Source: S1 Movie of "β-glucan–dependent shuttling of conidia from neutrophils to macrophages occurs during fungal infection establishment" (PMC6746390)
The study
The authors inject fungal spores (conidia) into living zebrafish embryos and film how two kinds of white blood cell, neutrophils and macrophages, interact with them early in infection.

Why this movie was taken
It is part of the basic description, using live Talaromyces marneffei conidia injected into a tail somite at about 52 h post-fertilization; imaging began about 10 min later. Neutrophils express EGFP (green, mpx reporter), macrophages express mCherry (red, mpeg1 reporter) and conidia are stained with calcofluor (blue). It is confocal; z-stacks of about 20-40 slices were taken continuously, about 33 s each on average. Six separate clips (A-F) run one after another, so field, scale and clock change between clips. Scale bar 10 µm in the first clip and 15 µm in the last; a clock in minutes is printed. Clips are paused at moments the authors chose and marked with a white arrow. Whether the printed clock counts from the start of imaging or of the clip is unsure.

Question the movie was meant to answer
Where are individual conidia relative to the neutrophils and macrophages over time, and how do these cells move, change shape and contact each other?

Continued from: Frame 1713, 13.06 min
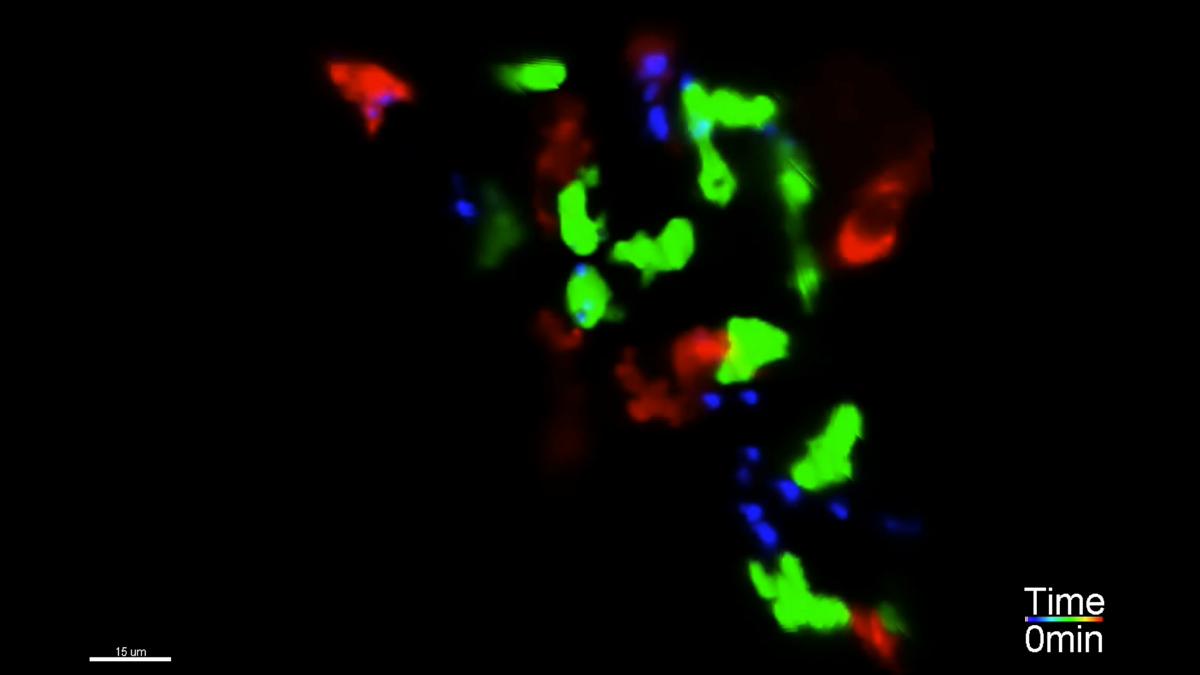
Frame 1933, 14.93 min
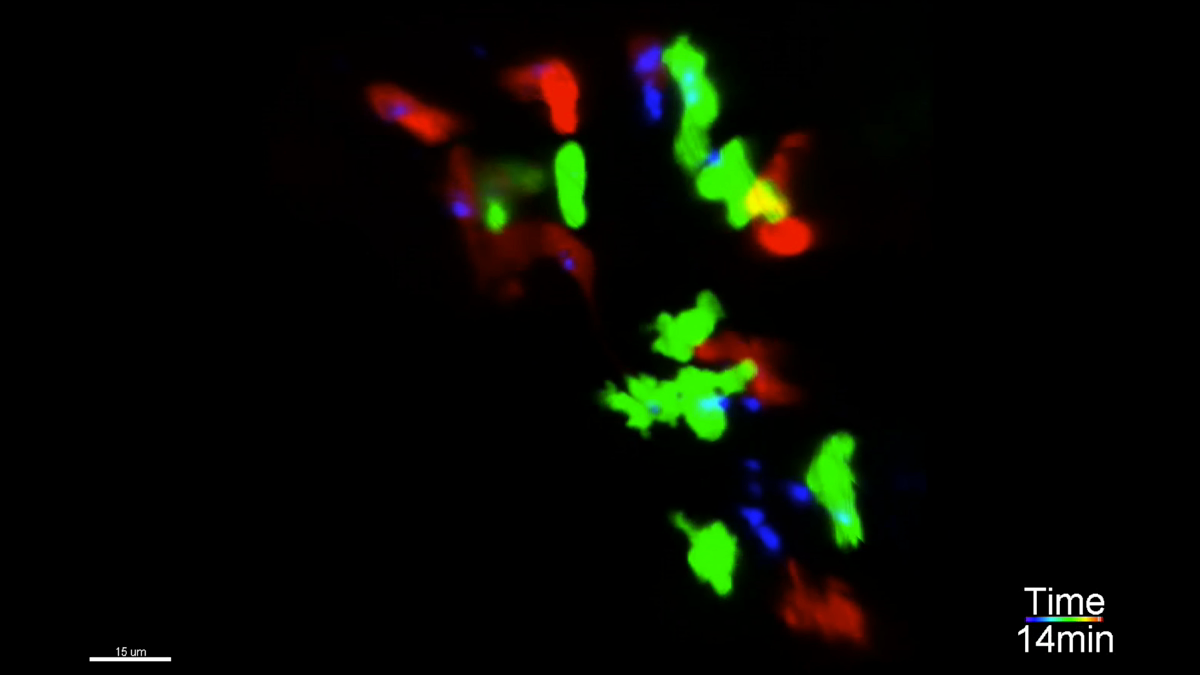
The compact neutrophil hands two conidia to one dim macrophage while keeping a third, so giving up one spore does not commit it to releasing all. First its spores rearrange: by 6 min the EGFP-covered middle spore has joined the one at the upper rim, by transport inside the cell or because the cell turns. At 7 min a dimmer conidium, probably that middle one, projects past the EGFP with little mCherry around it. By 9 min it lies inside the macrophage's mCherry and the brighter one sits at the junction. By 10 min the second is at the macrophage's tip, and the cells part by 12 min without an obvious tether. A spore that starts over the cell body can therefore still reach the rim and cross. The third, brushed by another macrophage at 1 to 3 min without being taken, stays in a dark gap in the EGFP, as expected for a phagosome that excludes cytoplasm. This supports separate storage.

By 14 min the macrophage has spread and moved off with both conidia in one arm. The donor keeps its spore as it reaches the neutrophil crowd at 13 min. I had expected handover at its lower end, but the macrophage engaged the upper one.

Elsewhere, an elongated neutrophil meets a bright macrophage from 11 min; their strong EGFP–mCherry overlap could mean stacking or engulfment.

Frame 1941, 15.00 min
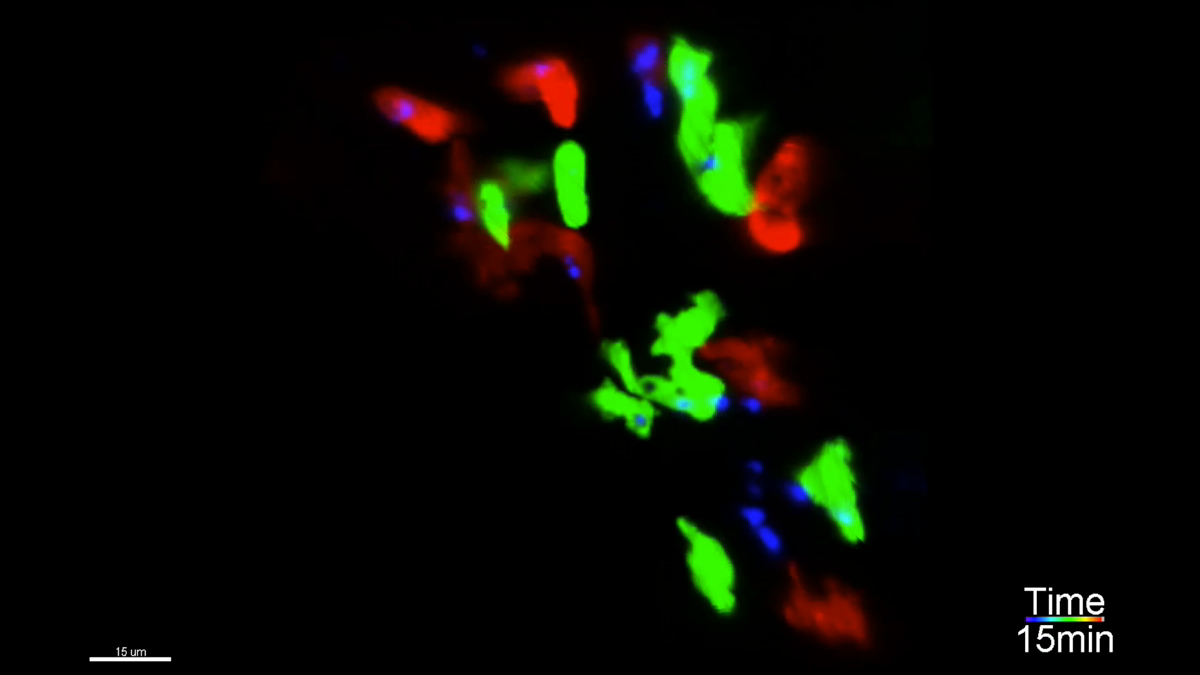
The recipient macrophage most likely still carries both transferred conidia: the calcofluor in its arm forms two spots about 2-3 µm apart. They stay within its mCherry as its thin process reaches toward the neutrophil crowd, so the handover has held for several minutes. In that crowd, the leftmost neutrophil separates visibly from its neighbours and still has calcofluor in a gap in its EGFP, probably the donor with its retained spore; its spore could be followed up to the crowd, but mixing with other neutrophils there leaves some doubt.

The engulfment I raised as a possibility elsewhere now looks unlikely. Within about a minute the EGFP-mCherry overlap shrinks to a point of contact, the neutrophil is bright and intact, and the macrophage shows no obvious EGFP left inside. A neutrophil crossing over or under the macrophage fits better. The calcofluor spot stays on the neutrophils' side, so this contact passed no visible spore.

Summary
Neutrophils and macrophages both engage injected conidia, and some spores change hosts. A neutrophil carries a spore, often at its rim; a macrophage contacts that site and keeps the spore as the cells part. In clip A the cells touch from about 3 to 9 min, separate by 11 min, and the spore lies over the macrophage body by 17 min and still at 28 min. In clip B a macrophage process stretches from the spore at 7-8 min, then recoils within one stack, carrying calcofluor about 13 µm. In clips C (1-5 min) and D (about 12-14 min) the neutrophil trails an EGFP-positive tail, probably its uropod. In clip E (about 5-10 min) one neutrophil apparently passes several spores; in clip F (7-10 min) another passes two while keeping a third. Donors that can be followed (A, C, D, E and F) stay bright and keep moving or changing shape, arguing against simple engulfment of dying neutrophils. Actin-driven uptake and myosin-driven retraction are probable, but neither was imaged.

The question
The movie answers the question partly. It clearly shows conidia moving from neutrophil-associated to macrophage-associated positions through direct contact, best in clip A (0-28 min), C (0-9 min) and F (0-15 min). Neutrophils round up, branch and crawl; macrophages extend arms, cup spores and retract. Clip D shows the tail well, but the spore's final uptake is less certain, and a second spore there hardly moves while both cell types overlap it in turn, so overlap alone is not transfer. Overlapping neutrophils obscure the donor in B, and crowding obscures spore number in E and the donor's last position in F. Projections cannot prove that spores are inside cells, and half-minute stacks miss the exact crossing. Because the authors chose the clips, they cannot show how common transfer is. The host may matter for the spore: in other zebrafish work neutrophils kill *T. marneffei* conidia while macrophages shelter them (PMC6010348). Calcofluor does not report that fate here.

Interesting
1. Contact seems insufficient for transfer. A loaded neutrophil in C keeps its spore despite macrophage contact from 7 min, the donor in D keeps its spore through contact from about 2 to 8 min, and the retained spore in F is touched at 1-3 min. Spore position or surface recognition may be limiting; moderate confidence. Blocking fungal-glucan receptors and scoring contacts would test this.

2. Release may be spore by spore, and a spore may have to reach the rim first. In F a spore first seen over the cell body joins the rim, and a conidium, probably that one, then projects past the EGFP before it crosses, while the retained spore sits in an EGFP gap. Low to moderate confidence, from one neutrophil whose turning could mimic transport. Membrane-labelled neutrophils with a phagosome marker, imaged faster, would show whether spores are expelled, surface-bound or passed inside membrane.

3. Either cell can form the tether (macrophage in B, neutrophil in C and D), suggesting adhesion near the spore that outlasts broader contact; the abrupt recoil in B suggests tension. Fairly confident about the strands, less about their cause. Two-colour membrane reporters would show whether donor membrane accompanies the spore; cutting tethers by laser or disrupting adhesion would test their role.

